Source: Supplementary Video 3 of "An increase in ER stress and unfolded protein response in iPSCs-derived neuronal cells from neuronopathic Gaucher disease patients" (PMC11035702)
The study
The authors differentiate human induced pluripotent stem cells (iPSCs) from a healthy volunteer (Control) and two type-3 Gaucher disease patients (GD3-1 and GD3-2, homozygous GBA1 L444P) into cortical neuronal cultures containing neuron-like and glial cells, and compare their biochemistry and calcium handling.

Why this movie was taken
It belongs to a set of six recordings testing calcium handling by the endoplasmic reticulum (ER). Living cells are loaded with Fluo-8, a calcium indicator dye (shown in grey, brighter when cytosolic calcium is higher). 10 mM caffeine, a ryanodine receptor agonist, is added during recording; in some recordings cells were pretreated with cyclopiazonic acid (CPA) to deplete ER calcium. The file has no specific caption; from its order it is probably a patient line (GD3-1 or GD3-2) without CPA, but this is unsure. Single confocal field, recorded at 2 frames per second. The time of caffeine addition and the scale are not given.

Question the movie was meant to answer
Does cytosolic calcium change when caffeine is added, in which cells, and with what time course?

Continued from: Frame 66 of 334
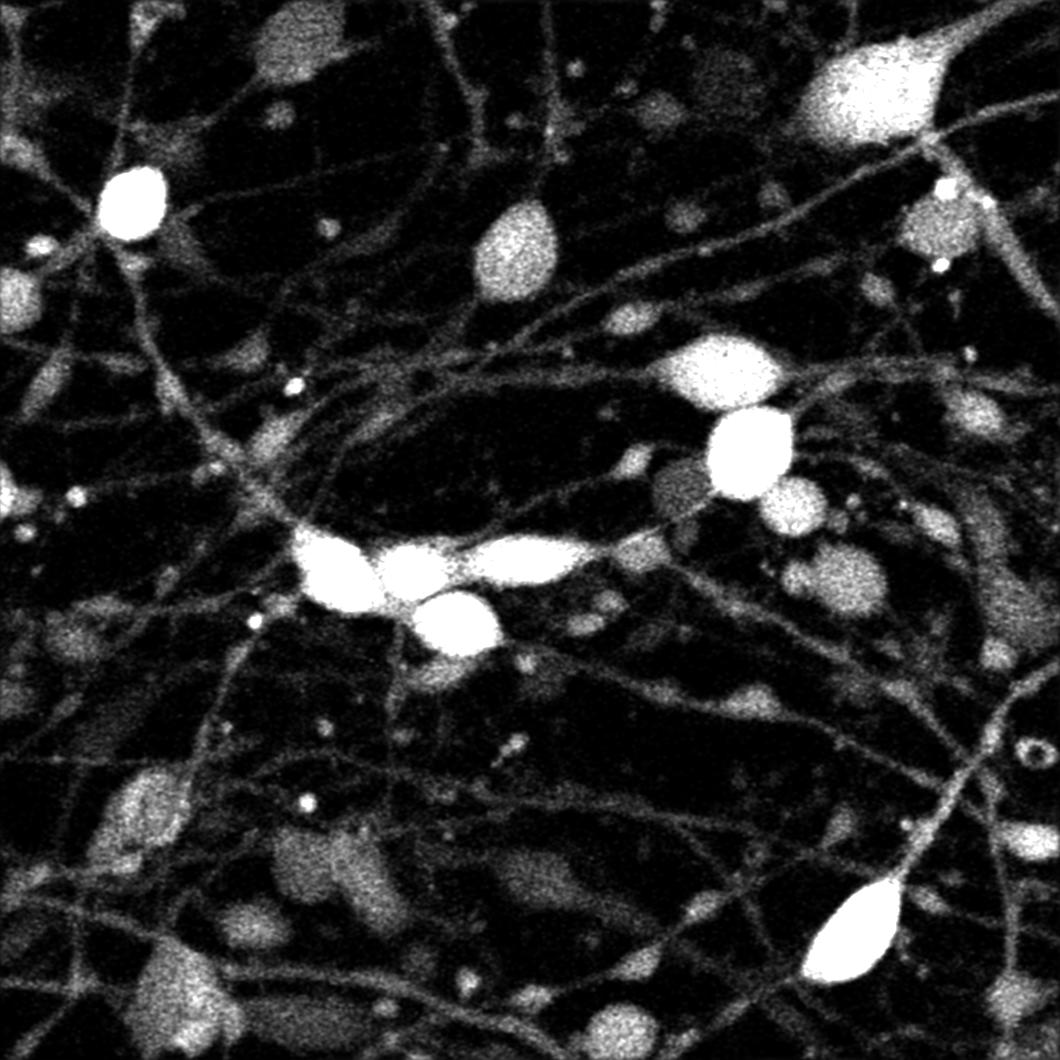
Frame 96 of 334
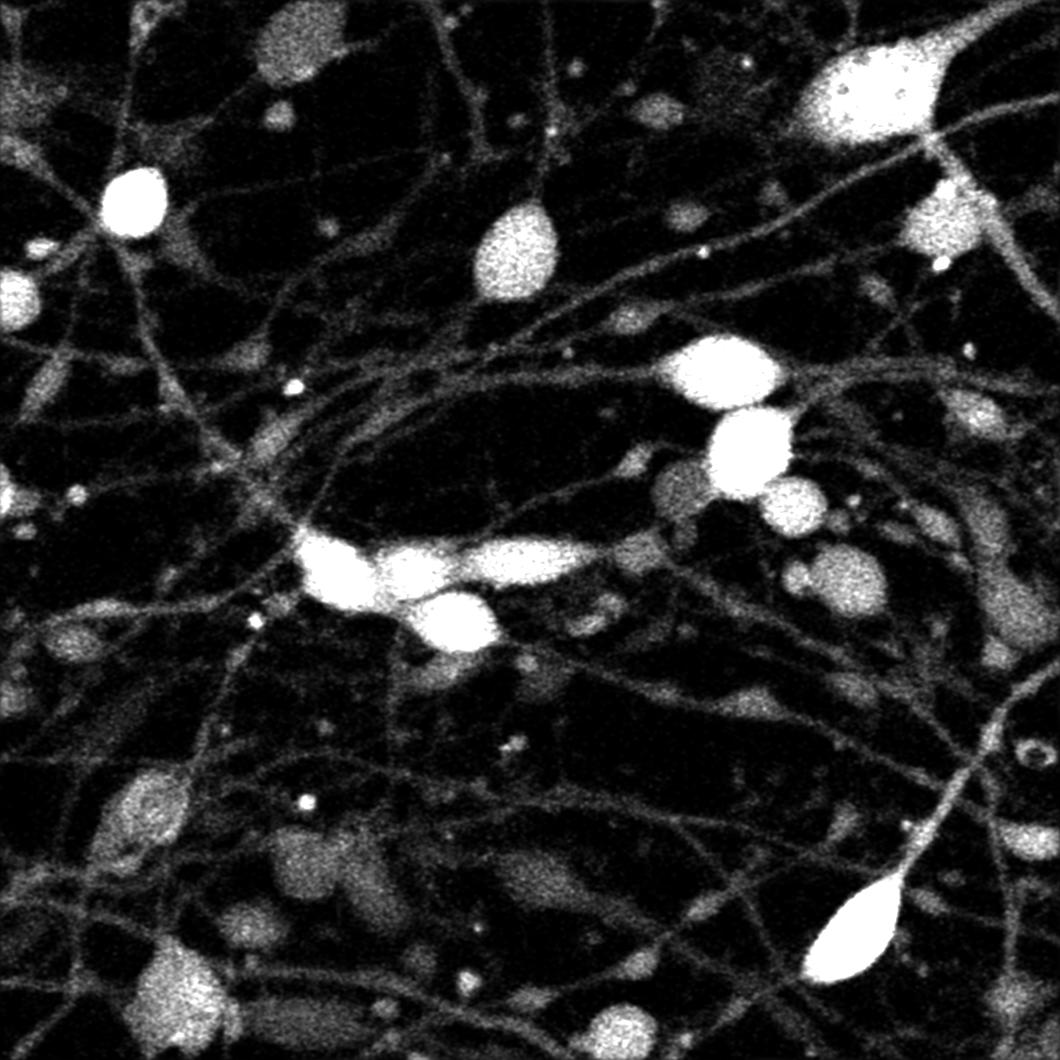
Two time courses now separate: small thin cells are clearing calcium while a slow group of larger somata is still filling. The spindle cells and the small cell at the chain's right end lose much of their rise, at rates that halve it in roughly 20 to 35 s, and the thin curved cell beneath the chain begins to fade too. Over the same seconds the soma below the upper-right neuron gains about a third, as do the left-edge cell and the dim triangular soma in the lower left, and others climb with them. Even the dim round cell touching the saturated soma now brightens by about a fifth, so it responds late and weakly.

Emptying a store should give a transient once pumps clear the calcium, as the small cells show. A slower rise and plateau in large somata could reflect slower pumping per unit volume, stronger buffering or continued entry: store-operated entry has been shown in cortical neurons elsewhere [PMC5735122], and voltage-gated channels refill ryanodine-sensitive stores in hippocampal neurons [PMC6642203]. The teardrop, oval, upper-left and chain somata sit at the recording's limit, so their apparent plateau is no evidence that calcium is steady; only the tapered chain cell begins to emerge from clipping.

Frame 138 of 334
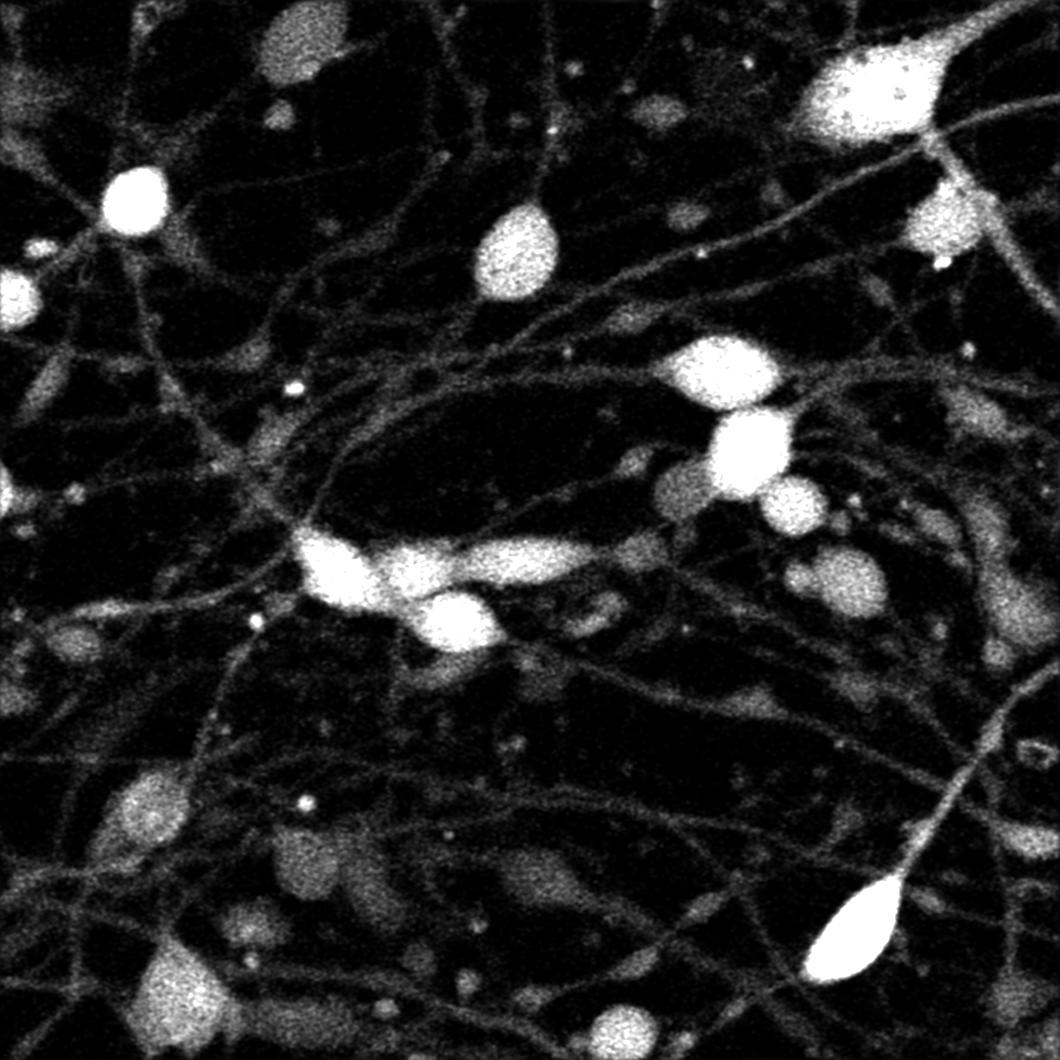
Calcium clearance is gaining on release and entry in most early responders. The smallest cells are furthest along: the elongated lower-left cell has lost about four fifths of its rise, and the spindle cells and the chain's right-end cell well over half. The chain's tapered and middle cells continue a gradual fade, and the oval soma and the soma beneath the chain begin to drop out of clipping, while the upper-left and teardrop somata remain clipped throughout. The teardrop's process keeps dimming, so that cell is probably recovering unseen in its soma.

The slow group reaches its crest instead of fading: the soma below the upper-right neuron and the pear-shaped soma level off, the dim round cell creeps to about a third above its resting signal, and the left-edge cell climbs until most of it clips. Such opposite trends argue against bleaching or a general focus drift. If caffeine is still present, leaky ryanodine receptors would return much of what SERCA pumps into the ER, leaving net removal to plasma-membrane pumps and exchangers; that burden should be heaviest in cells with little membrane per volume. No repeated calcium oscillations are evident, though clipping could hide them in the brightest cells.

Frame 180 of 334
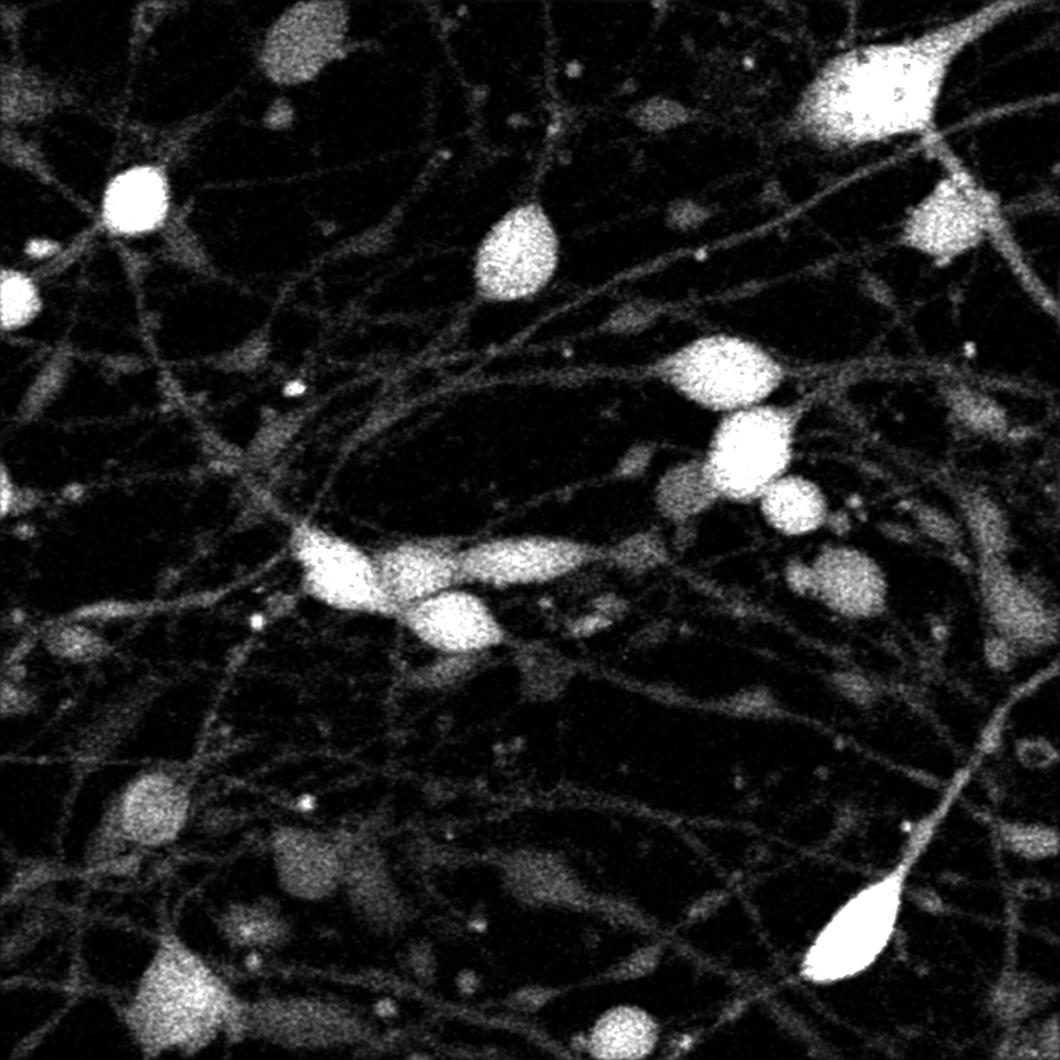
The responding cells are still in a slow, incomplete recovery more than a minute after their calcium rose. Over these 21 s the chain's middle and tapered cells lose roughly a tenth of their signal, the oval soma and the soma beneath the chain drop further out of clipping, and the soma below the upper-right neuron begins to decline from its late crest. The teardrop soma stays clipped. No cell fires a clear second transient. So shallow a decline in the large somata fits a balance in which leaky ryanodine receptors and continued entry nearly offset the pumps, although high-affinity dye near its upper range can also make a real fall look shallow.

Not every cell is declining: the left-edge cell edges higher, and the small round cell touching the initially saturated soma and the dim round cell on that soma's other side both hold roughly steady. The contrast with the fading chain argues against a field-wide drift and suggests that each cell's own stores, channels and pumps set its timing more than contact does.

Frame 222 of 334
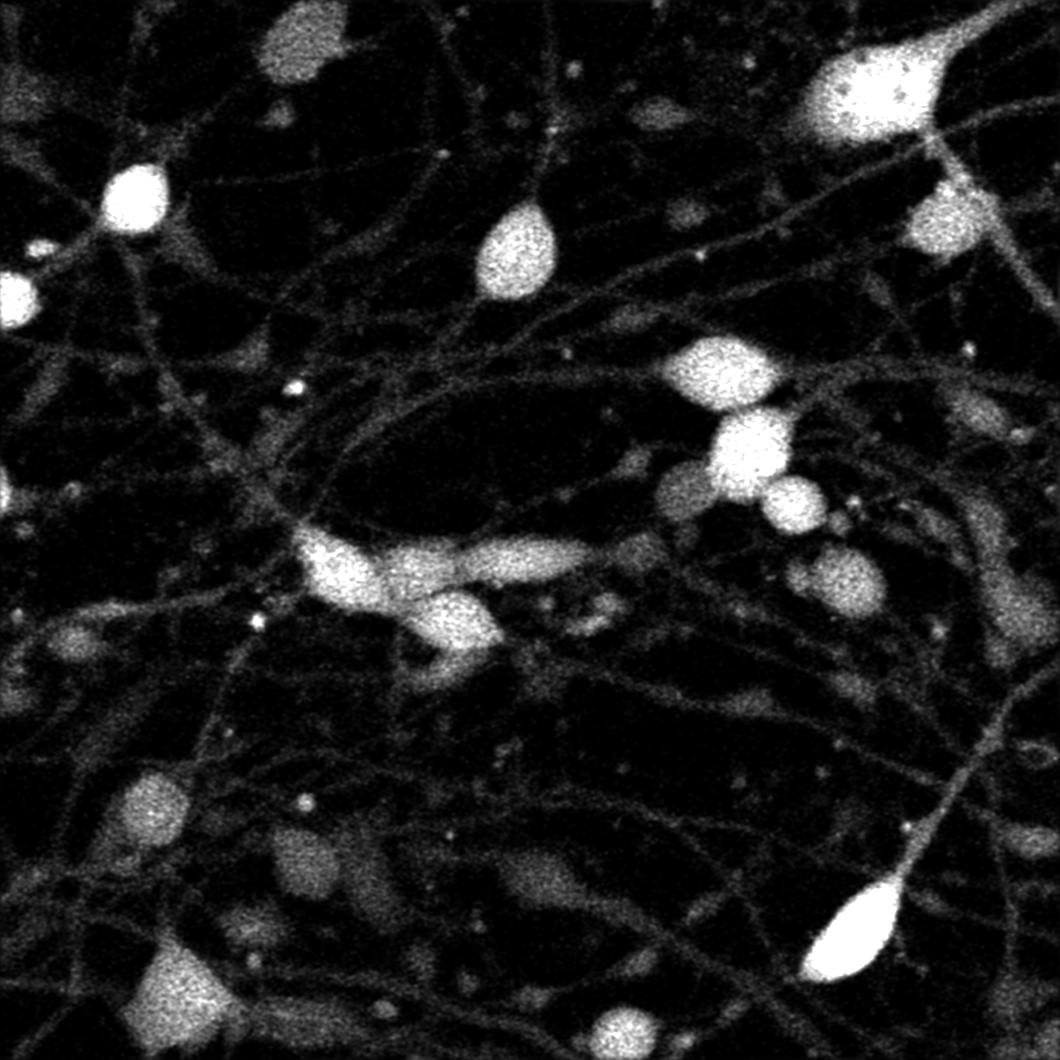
The thin, curved cell or process beneath the lower soma of the chain releases calcium a second time while its neighbours continue their slow recovery. Having faded most of the way back from its earlier, gradual rise, it more than doubles its signal within about 1 s, then loses nearly three quarters of that gain over the next 14 s. This cell can therefore refill a store or admit calcium afresh, and clear it quickly, so caffeine has not disabled removal everywhere. The abrupt onset, much faster than its first rise over several seconds, suggests a different trigger, perhaps IP3-driven release in a glial cell or a burst of calcium entry in a neuron; its shape cannot settle its identity. The soma above shows no matching rise, which argues against simple spread between them.

That soma, the chain's far-end cell and the oval soma lose a little more Fluo-8 signal, and the initially saturated soma starts to emerge from clipping, so it is not permanently bright. The dim round cell begins to fade from its small late rise. The small round cell beside the saturated soma is steady, and the teardrop soma and left-edge cell stay clipped.

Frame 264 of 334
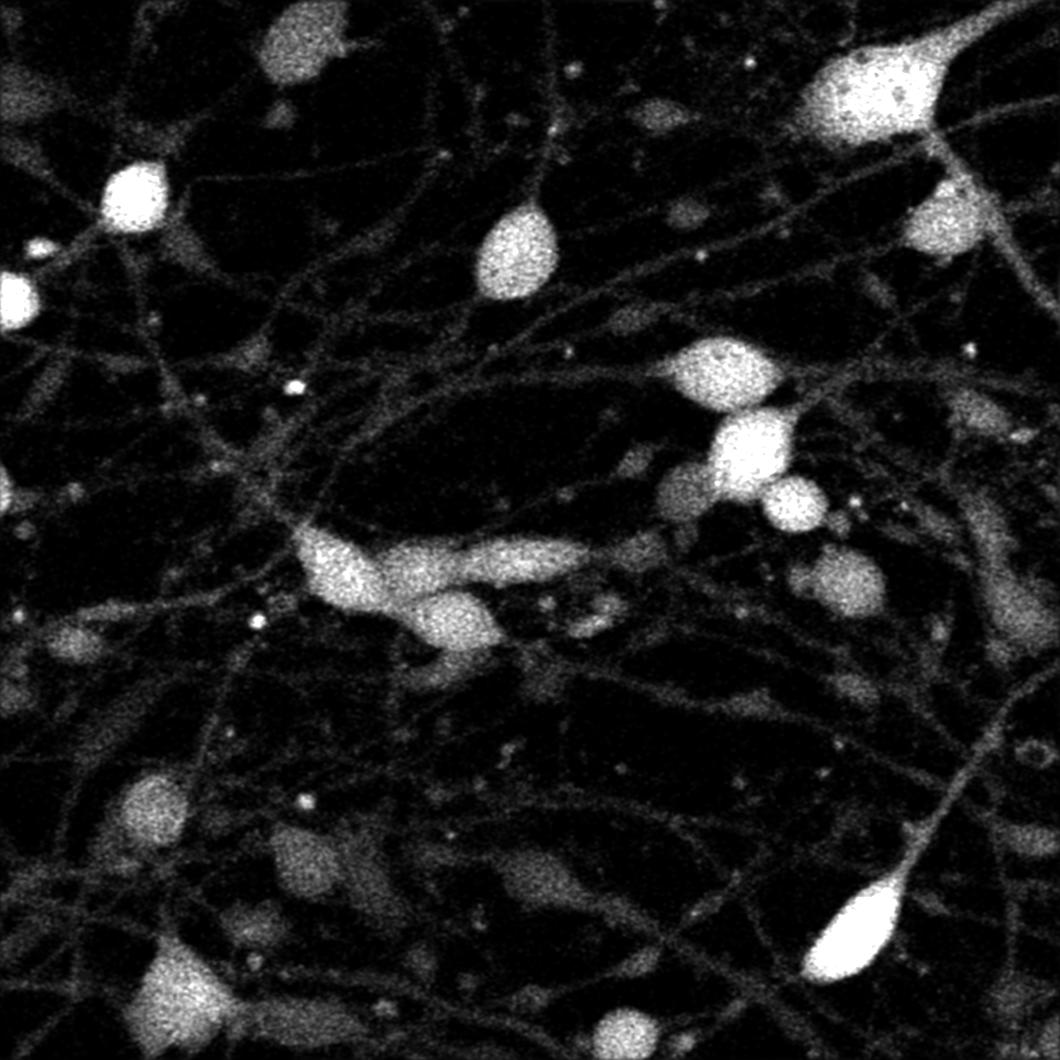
Nearly two minutes after the first rises, calcium is still being cleared only slowly in the large somata, and no cell releases a clear new transient over these 21 s. The tapered, middle, far-end and lower cells of the chain each lose more Fluo-8 signal, the lower and far-end ones most visibly at over a tenth. The thin curved cell beneath them returns to about its level before its second transient, so it clears calcium faster than its neighbours, which stay high.

The late, weak responder beside the initially saturated soma, the dim round cell, continues to sink toward its resting signal, while the small round cell on the other side is steady; it has stayed bright since before the disturbance, so its calcium or dye content may simply be high. The upper-left soma and upper-right neuron begin to come off clipping more clearly, but the teardrop soma and left-edge cell do not. Raised calcium in cells that keep their shape and processes fits continued entry with leaky ER stores, but overload from impaired pumping is also possible. Without a washout or removal of external calcium, this movie cannot separate them.

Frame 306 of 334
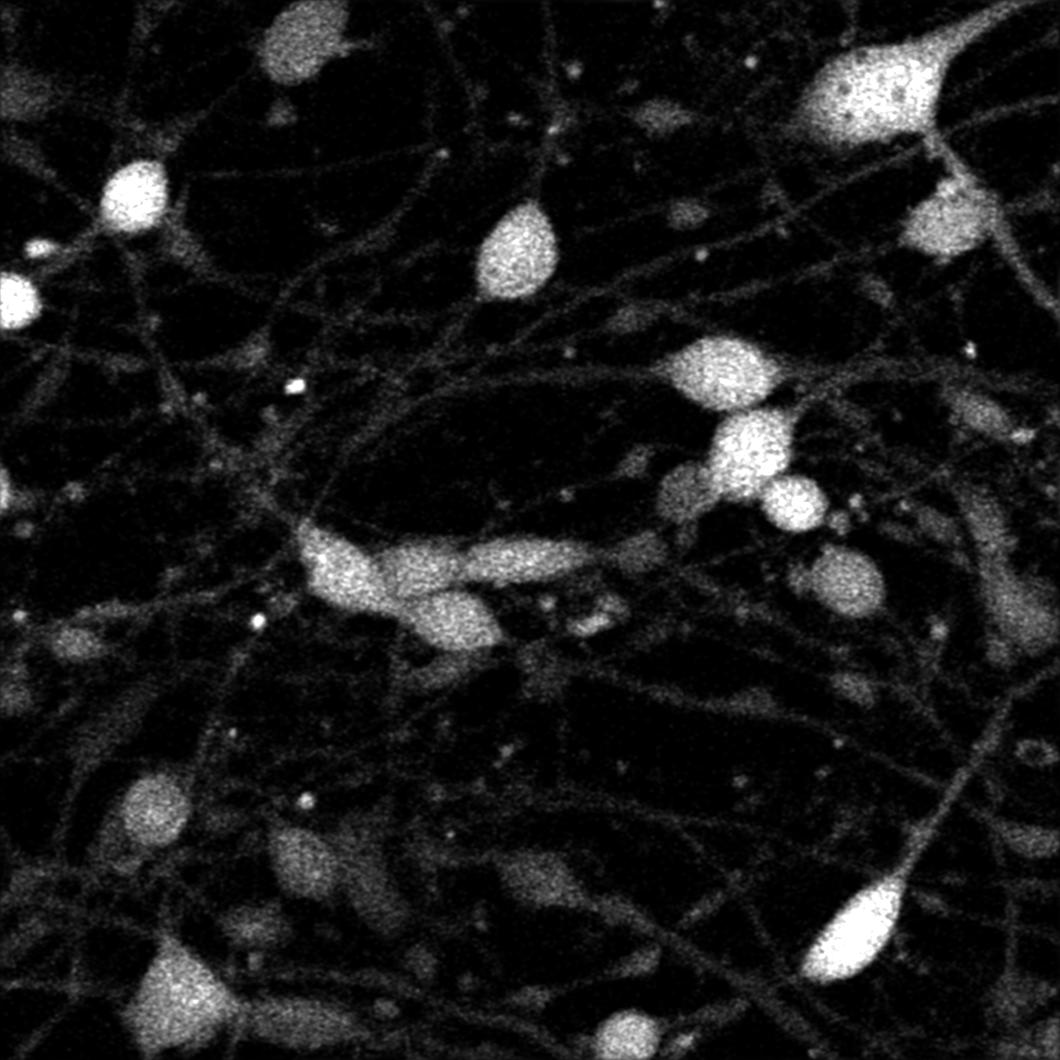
Cytosolic calcium is still falling slowly in the responding cells about two and a quarter minutes after the first rises, and no cell releases again over these 21 s. The lower chain soma loses another tenth or so, and the tapered, middle and far-end chain cells somewhat less. The upper-right neuron, the upper-left soma and the initially saturated soma come clearly out of clipping, and the teardrop soma begins to do so at its margins while its process dims slightly. Even the strongest responder may therefore be recovering, with pumps and exchangers slightly ahead of supply. The thin curved cell falls below its level before the second transient and approaches its original rest, and the dim round cell is back near its starting signal. The left-edge cell alone stays almost fully clipped.

The initially saturated soma was bright before any response, so its decline need not be recovery from caffeine. Bleaching does not explain the shared fade: somata in the lower left and at the top that never responded strongly scarcely lose signal over the same seconds. Faster dye loss from individual bright cells remains possible.

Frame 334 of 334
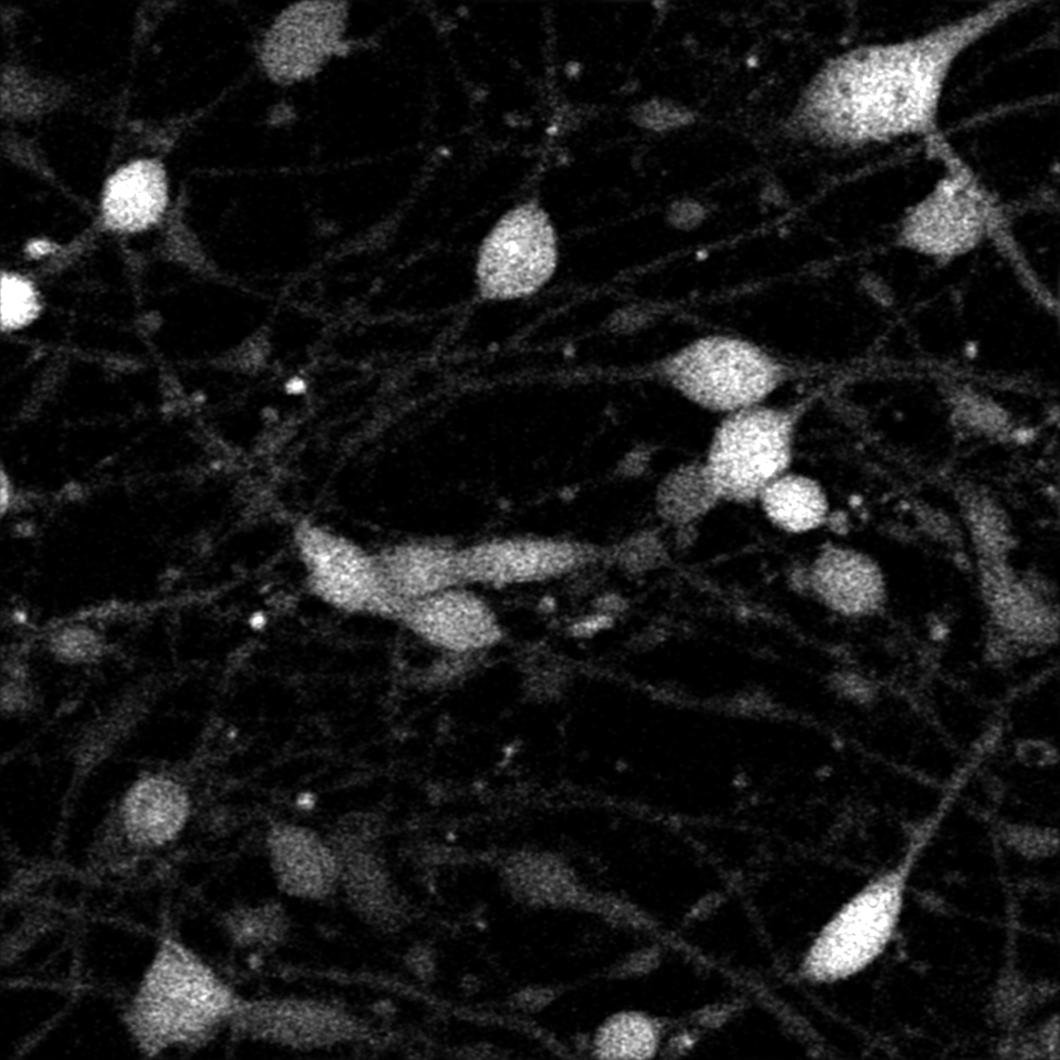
Many responding cells end the recording with calcium still raised, about two and a half minutes after the first rises, and no cell releases again in these last 14 s. The slow recovery goes on rather than pausing: much of the teardrop soma drops out of clipping, and the upper-left soma, upper-right neuron, oval soma and far-end chain cell each lose a few per cent more, while weakly responding somata barely change. The left-edge cell stays clipped. The borders between chain cells become less distinct, so slight refocusing may add to some dimming.

Across the movie, cytosolic calcium rose in most cells, with staggered onsets, rises lasting from about 3 to over 30 s, and recovery that was quick in small thin cells and slow in large somata. That fits caffeine opening ryanodine receptors on filled ER stores, with slower clearance or added calcium entry in the large cells. Clipping hides the true peaks. One other recording of this set shows a similarly widespread rise and four show only small or scattered ones, but their cell lines and pretreatments are not stated, so this field cannot attribute the pattern to Gaucher disease.

